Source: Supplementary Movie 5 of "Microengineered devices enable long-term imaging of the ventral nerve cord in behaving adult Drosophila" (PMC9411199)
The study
The authors build small implants, numbered transparent thoracic windows and a remounting stage, meant for repeated two-photon imaging of the ventral nerve cord (VNC) of adult Drosophila while the tethered fly behaves.

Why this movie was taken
It tests the method in a male, implanted 1 day after eclosion. Genotype: Act88F:Rpr (removes indirect flight muscles); GMR57C10-Gal4 / UAS-GCaMP6f; UAS-tdTomato, so the calcium sensor GCaMP6f (brighter when calcium rises) and the anatomical marker tdTomato are expressed throughout the nervous system. Colours are not defined; cyan is probably GCaMP6f and red tdTomato. Three columns, labelled 1, 5 and 10 dpi (days post-implantation). Top row: one horizontal plane of the prothoracic neuromere of the VNC, each frame the average of three images, 10.7 frames per s. Bottom row: simultaneous side-view camera of the fly on a spherical treadmill, recorded at 80 frames per s. No clock or scale bar is visible; playback speed is not stated.

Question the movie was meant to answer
What can be seen of VNC structure and activity at each session, and how, if at all, does the signal relate to the fly's behaviour?

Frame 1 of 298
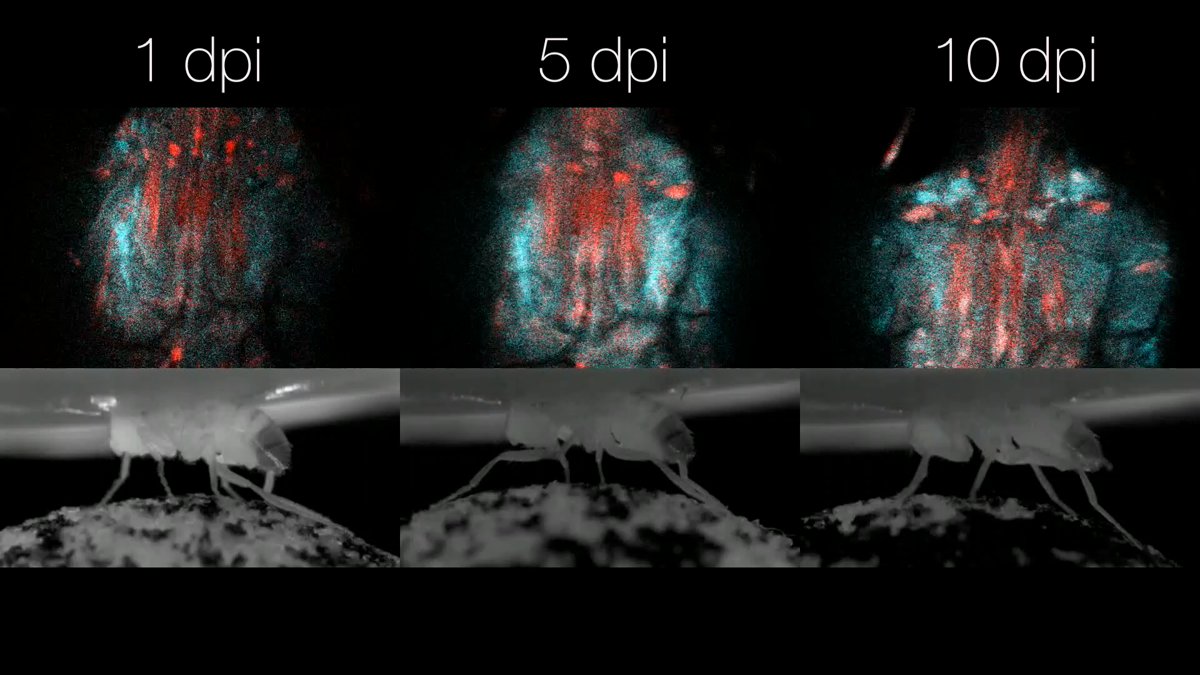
The prothoracic neuromere of the ventral nerve cord houses the circuits that move the forelegs. From other work, descending axons bring commands from the brain, leg sensory axons bring touch and proprioception, and local interneurons combine both to drive motor neurons. Most synapses lie in neuropil flanking longitudinal axon tracts, with cell bodies in a surrounding rind. Because nearly all neurons carry both proteins, the GCaMP6f signal in this plane pools calcium from many cell types, so it can show when a region is active but not who drives whom. tdTomato, which ignores calcium, tells activity from tissue movement. The experiment asks whether this tissue stays visible and responsive over ten days with an implant, and whether its calcium follows behaviour.

At all three sessions the cord keeps its basic layout: tdTomato-rich tracts run along the midline, and neuropil with stronger GCaMP6f (assuming the probable channel assignment) lies beside them. Bright lateral GCaMP6f bands are on both sides at 5 dpi but mainly one at 1 dpi, while at 10 dpi the anterior neuropil is brightest; slightly different planes could explain this as easily as physiology. The fly stands with its legs on the ball in each session, but one frame cannot separate rest from a walking step, nor baseline from evoked calcium.

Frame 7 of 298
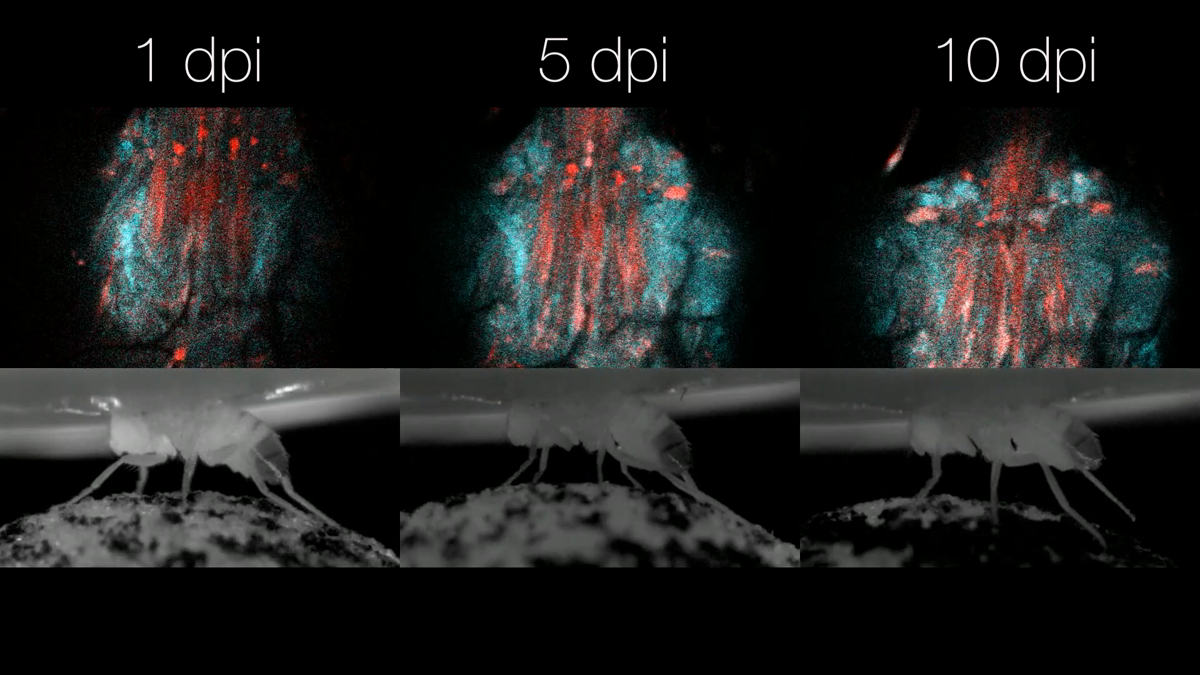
The fly is stepping at 1 and 5 dpi, where the legs take new positions and the ball's surface pattern moves between samples. At 10 dpi the ball pattern hardly shifts and most feet stay planted while the hind legs are repositioned, so the fly is probably standing and adjusting its posture. The foreleg circuits are therefore probably engaged in walking in two sessions and in holding stance in the third.

The biggest tissue change is at 5 dpi, where the lateral GCaMP6f bands lose their sharp outline. The tdTomato tracts and dark, probably tracheal, branches change shape with them, and a tdTomato-positive patch appears laterally. Because tdTomato does not report calcium, the cord has most likely shifted or deformed as leg and body muscles pulled on the thorax, bringing other tissue into the plane. At 1 dpi the dimmer side gains some GCaMP6f signal, but tdTomato and the dark branches also change there, so movement could explain it.

At 10 dpi the paired anterior neuropil patches lose about a tenth of their GCaMP6f signal on both sides, while the tdTomato landmarks keep the same pattern. Calcium there may be starting to fall, although so small a drop over so few images is weak evidence.

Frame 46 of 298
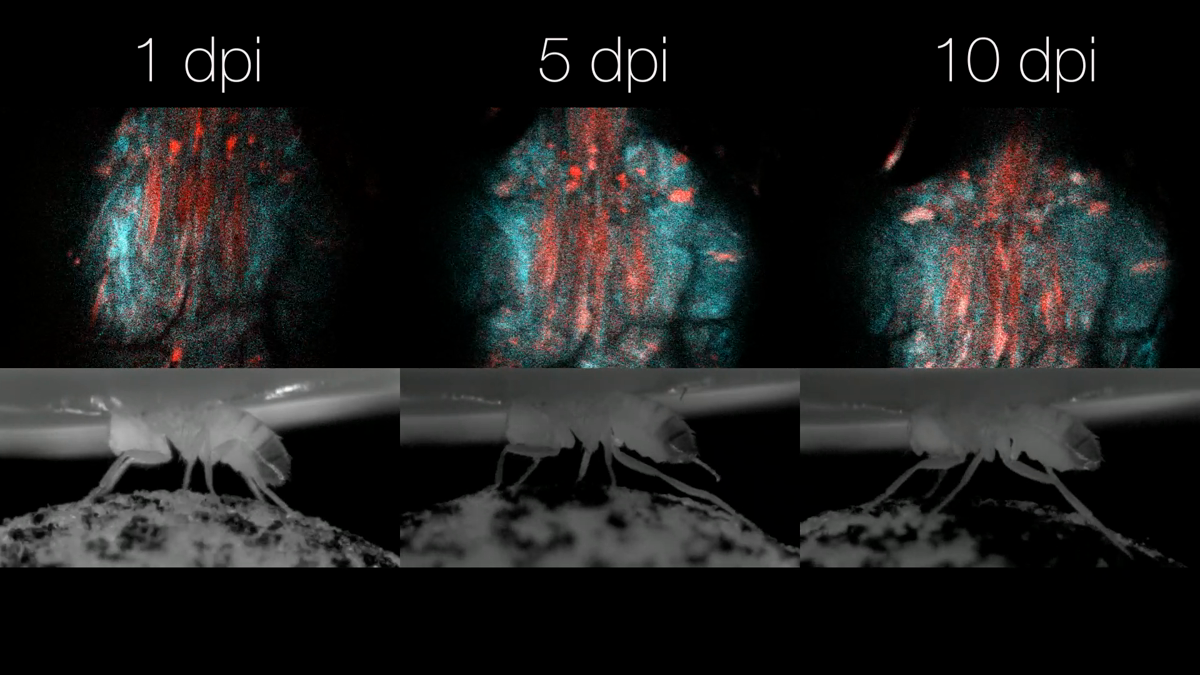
At 10 dpi calcium falls in the anterior part of the foreleg neuromere. The paired anterior neuropil patches fade progressively on both sides, losing about a fifth of their GCaMP6f over this interval, while tdTomato keeps its brightness and nearly its exact pattern in the same tissue. The cord has therefore hardly left its plane, and falling calcium explains the fade better than movement does. The fly stands almost still at first and then begins to step forward, so the fade is not simply the loss of walking activity. Descending or sensory drive that was high before the recording may be subsiding, or local inhibition rising.

At 5 dpi the cord's movement proves reversible. The sharp lateral GCaMP6f bands return and then soften again as the lateral tdTomato patch reappears, which strengthens the motion explanation. The fly bends its abdomen down briefly and steps on; by the end the abdomen is lifted and a hind leg reaches its rear end, perhaps in grooming, so body posture may help displace the cord.

At 1 dpi the bright band stays one-sided and varies in step with tdTomato, so no calcium event separates from focus.

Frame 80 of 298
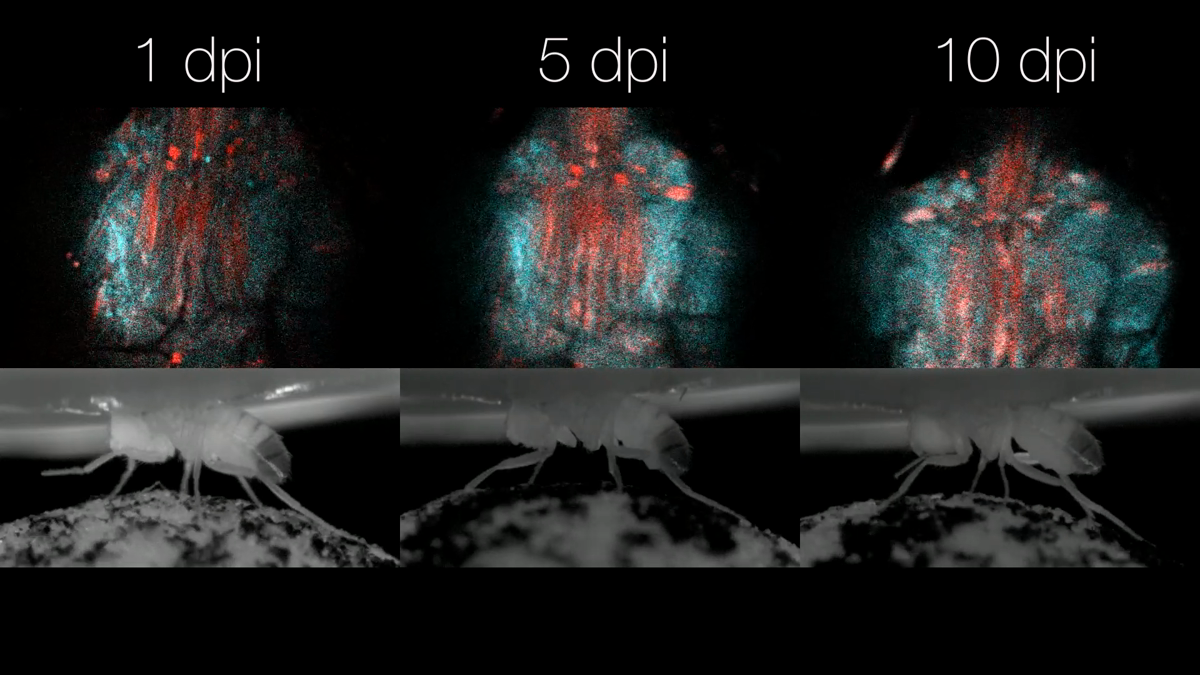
The fly is probably walking in all three sessions: legs alternate between reaching and support while the ball's surface pattern keeps changing, slowly at 5 dpi. The raised hind leg at 5 dpi, which recurs between stance poses, may be swing rather than grooming.

At 10 dpi calcium rises again as leg movement becomes more vigorous. GCaMP6f climbs in the anterior patches by about 15 percent and in the lateral neuropil by roughly a fifth on both sides, while tdTomato brightness does not rise. The tracts briefly lose anterior definition and recover, but the tdTomato pattern returns to its earlier form with GCaMP6f still higher. More leg sensory feedback, motor drive or descending drive could each raise calcium across so much neuropil; the timing alone is a correlation.

At 5 dpi the cord holds one position through several leg poses, then shifts abruptly near the end. Sharp GCaMP6f bands reappear on both sides while the tdTomato tracts change shape and the lateral patch dims. Because that position outlasts individual leg poses, slower changes in abdominal or thoracic tension are a better guess than the step cycle. At 1 dpi the one-sided band persists; a small GCaMP6f-rich spot flickers anteriorly, but tdTomato around it brightens too, so tissue entering focus is likelier than one active cell.

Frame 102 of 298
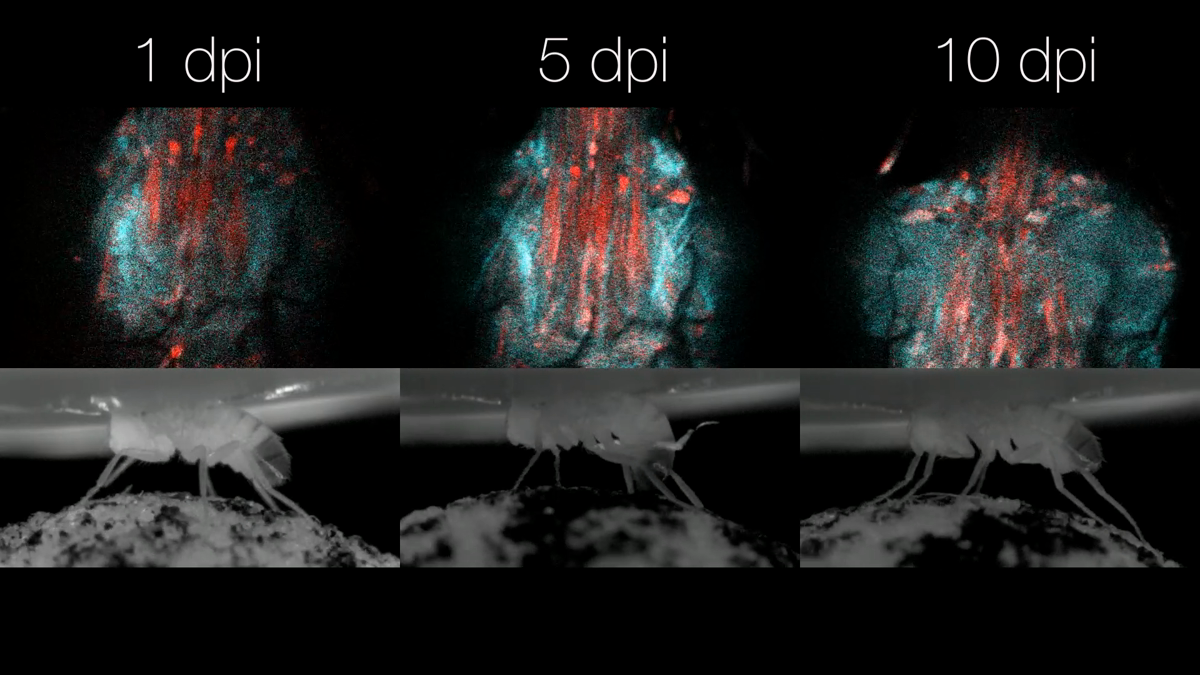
At 5 dpi the fly stops stepping and grooms its rear end, and the cord settles into a new position. The abdomen curls downward and the hind legs work at its tip while the forelegs and middle legs stay planted and the ball rests, until one hind leg is lifted high behind the body. This restores the grooming reading, at least for this bout.

The tdTomato tracts sharpen as the abdomen begins to bend, then hold nearly the same shape through the bout. That fits abdominal tension or internal pressure moving the cord. Within this steadier view, fine oblique fibres rich in GCaMP6f appear on one side and the anterior neuropil brightens. Grooming-related sensory or descending input could raise calcium there, but a small focal shift could also reveal these fibres.

At 10 dpi the fly keeps walking, and its broad GCaMP6f rise reaches a peak around frames 85 to 94 in the anterior patches and one lateral neuropil, then starts to decline. tdTomato keeps almost the same brightness and pattern throughout, so calcium rather than position probably sets this rise and fall. At 1 dpi the legs keep changing support, probably in walking, and the late softening of the band comes with tdTomato shape changes, so it is not a clear calcium event.

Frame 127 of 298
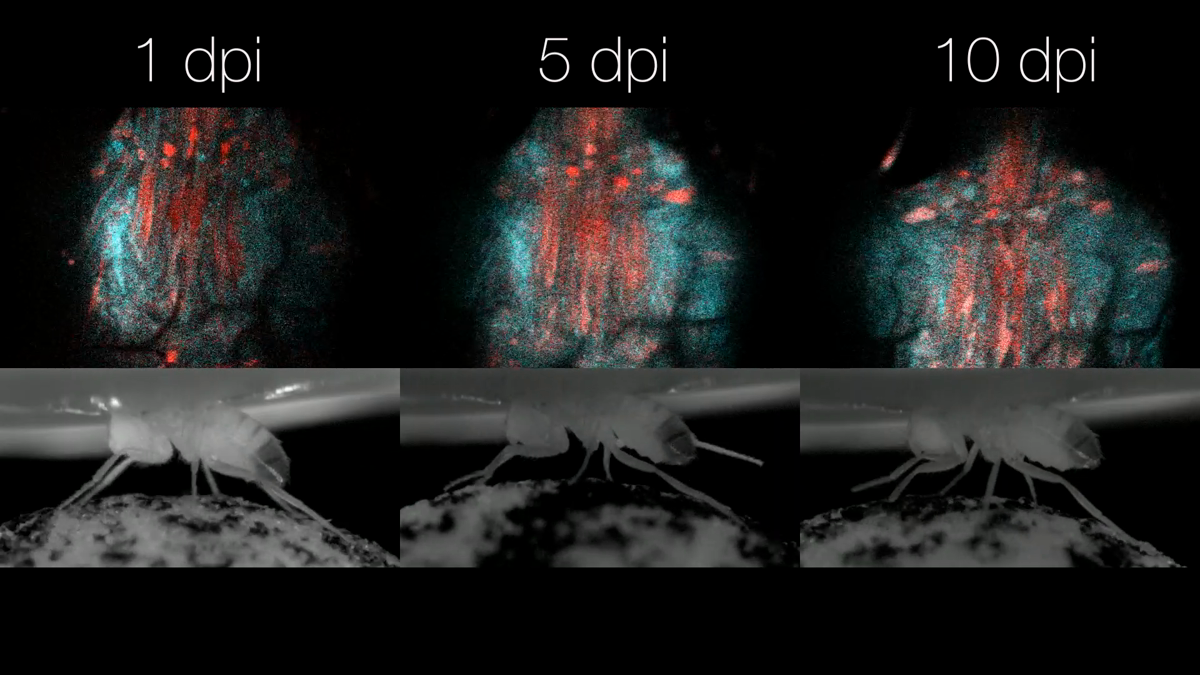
At 5 dpi the fly stops grooming, straightens its abdomen and returns its hind legs to the ball. It first stands with the ball almost still, then begins to walk as the legs change stance and the ball turns. The cord slides as the abdomen uncurls, blurring its tracts, then settles close to its grooming position. The oblique GCaMP6f-rich fibres return with it, now visible on both sides although grooming has ended. They therefore follow cord position more than behaviour, which weakens the suggestion of grooming-related calcium.

A hind leg then stretches straight back and the abdomen lifts. Over the same period the fibres and bands blur, and lateral neuropil and the tdTomato patch come into view. Abdominal tension or internal pressure probably pushes the cord through the focal plane, although leg muscles could contribute.

At 1 dpi a foreleg repeatedly reaches forward off the ball, but no GCaMP6f rise consistently accompanies it. At 10 dpi forward walking continues more gently and GCaMP6f goes on declining, by about a tenth in the anterior and lateral neuropil, while tdTomato stays nearly constant in brightness and pattern. Less leg feedback or weaker descending drive could lower calcium in this way.

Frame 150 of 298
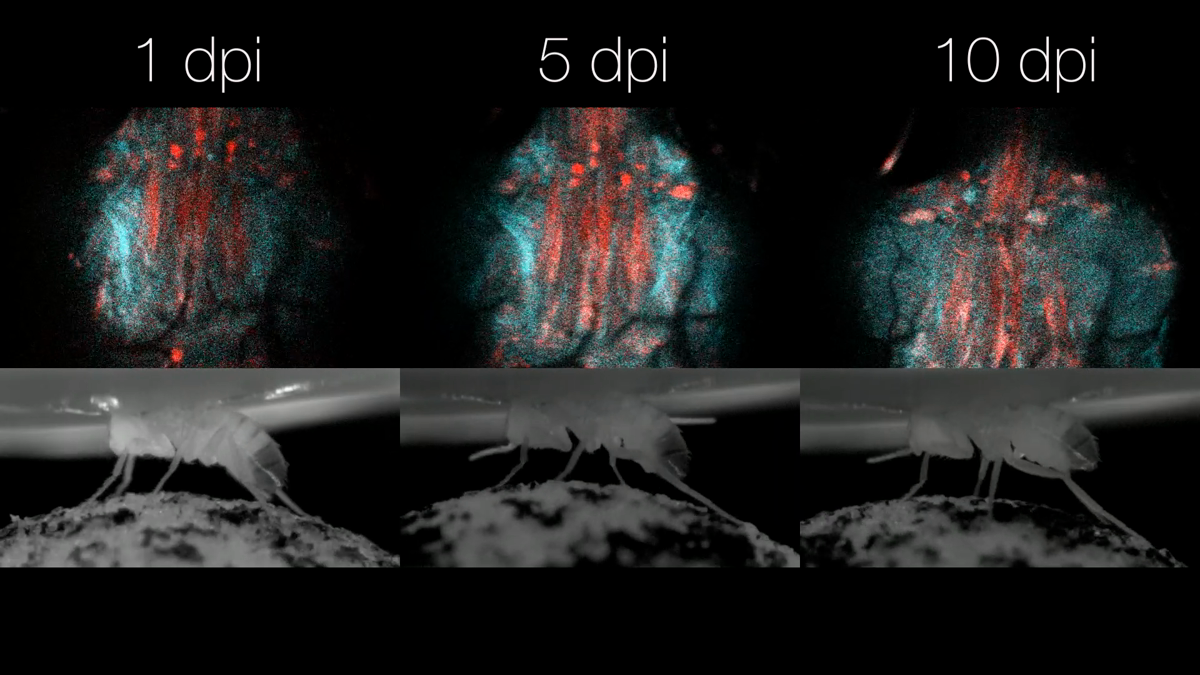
At 5 dpi the fly repeatedly lifts a hind leg high behind its body and returns it to the ball, ending with a foreleg raised as well. Walking is likely, because the other legs keep changing stance, but the height of the hind-leg lifts leaves kicking or brief grooming possible.

The cord now sharpens and blurs between successive samples, although the abdomen moves far less than in the grooming bout. Leg or thoracic muscles probably contribute, so my emphasis on slow abdominal tension at frames 80 and 127 was too narrow. No simple step-locked movement emerges: the tracts look both sharp and blurred with the hind leg down. GCaMP6f bands become prominent on both sides near the end, but the lateral tdTomato patch fades at the same time, favouring a plane shift over a clear calcium rise.

At 1 dpi, a foreleg reach coincides with softening of both markers, which outlasts it. At 10 dpi the late foreleg lift accompanies reshaped anterior tracts. Neither links GCaMP6f cleanly to foreleg control.

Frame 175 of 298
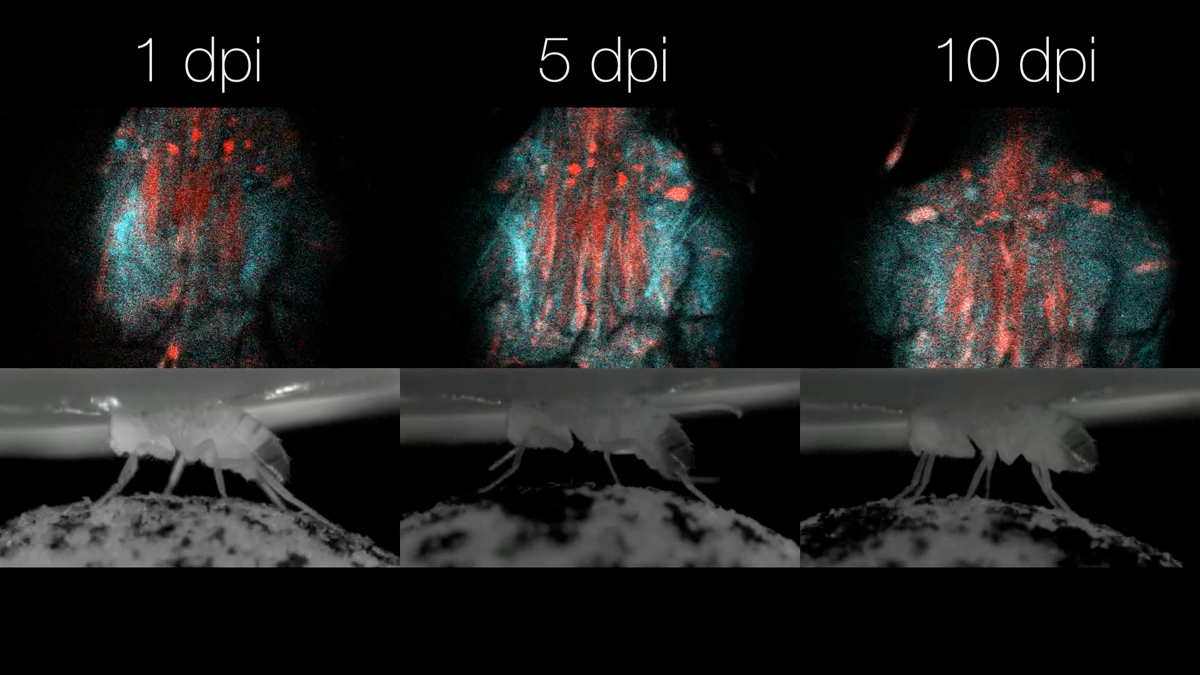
At 10 dpi the fly stops walking and lifts a hind leg high behind its body, repeatedly, while the ball stays nearly still and the other feet support it. This is probably grooming of the abdomen rather than stepping. GCaMP6f in the foreleg neuromere drops to its lowest level so far, by roughly a tenth in the anterior and lateral neuropil, and the small GCaMP6f-rich patch beside the midline dims. tdTomato keeps its brightness and pattern, so falling calcium explains this better than a plane change. The foreleg circuits may receive less stepping-related sensory and descending drive, since the forelegs now mostly support the body. One pause cannot establish the cause.

At 5 dpi the cord returns to similar positions under different leg poses. The lateral tdTomato streak and tract shapes match closely once with a hind leg held behind the abdomen and later with both hind legs down. Leg pose alone therefore does not set cord position; trunk muscle tension or body pressure probably contributes.

At 1 dpi the one-sided GCaMP6f band persists through several foreleg reaches, then softens as the tracts and dark branches also change shape. At that point the hind legs are drawn together behind the body, perhaps starting to groom or push.

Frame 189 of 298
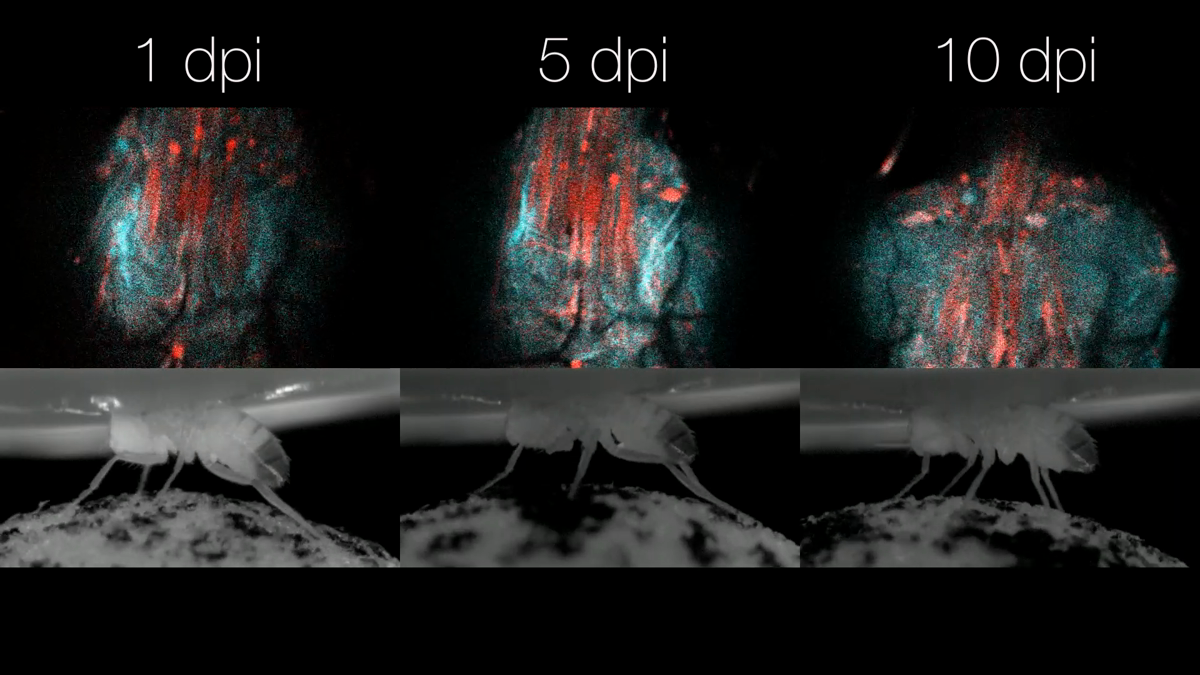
At 5 dpi the cord holds its position while the fly lowers its raised hind leg and comes to stand with the ball almost still, then shifts quickly near the end with both hind legs on the ball and little change in abdominal posture. The tdTomato tracts and dark branches rearrange, a tdTomato-positive spot enters at the posterior midline, and fine transverse and oblique fibres sharpen. The oblique GCaMP6f-rich fibres brighten most on one side, but arrive with this new anatomy, so calcium need not have risen. Thoracic muscle tension or internal pressure is a likely driver. The view now resembles 1 dpi, supporting the idea that plane accounts for much of the difference between sessions.

At 10 dpi the fly ends its pause, and the ball begins to turn in the opposite direction, as in backward stepping. The small GCaMP6f-rich patch beside the midline brightens again as tdTomato landmarks rearrange and a foreleg lifts, so position and renewed activity cannot be separated here.

At 1 dpi the one-sided band sharpens, then shrinks and softens around a foreleg reach, but tracts change too, leaving no clean calcium event.

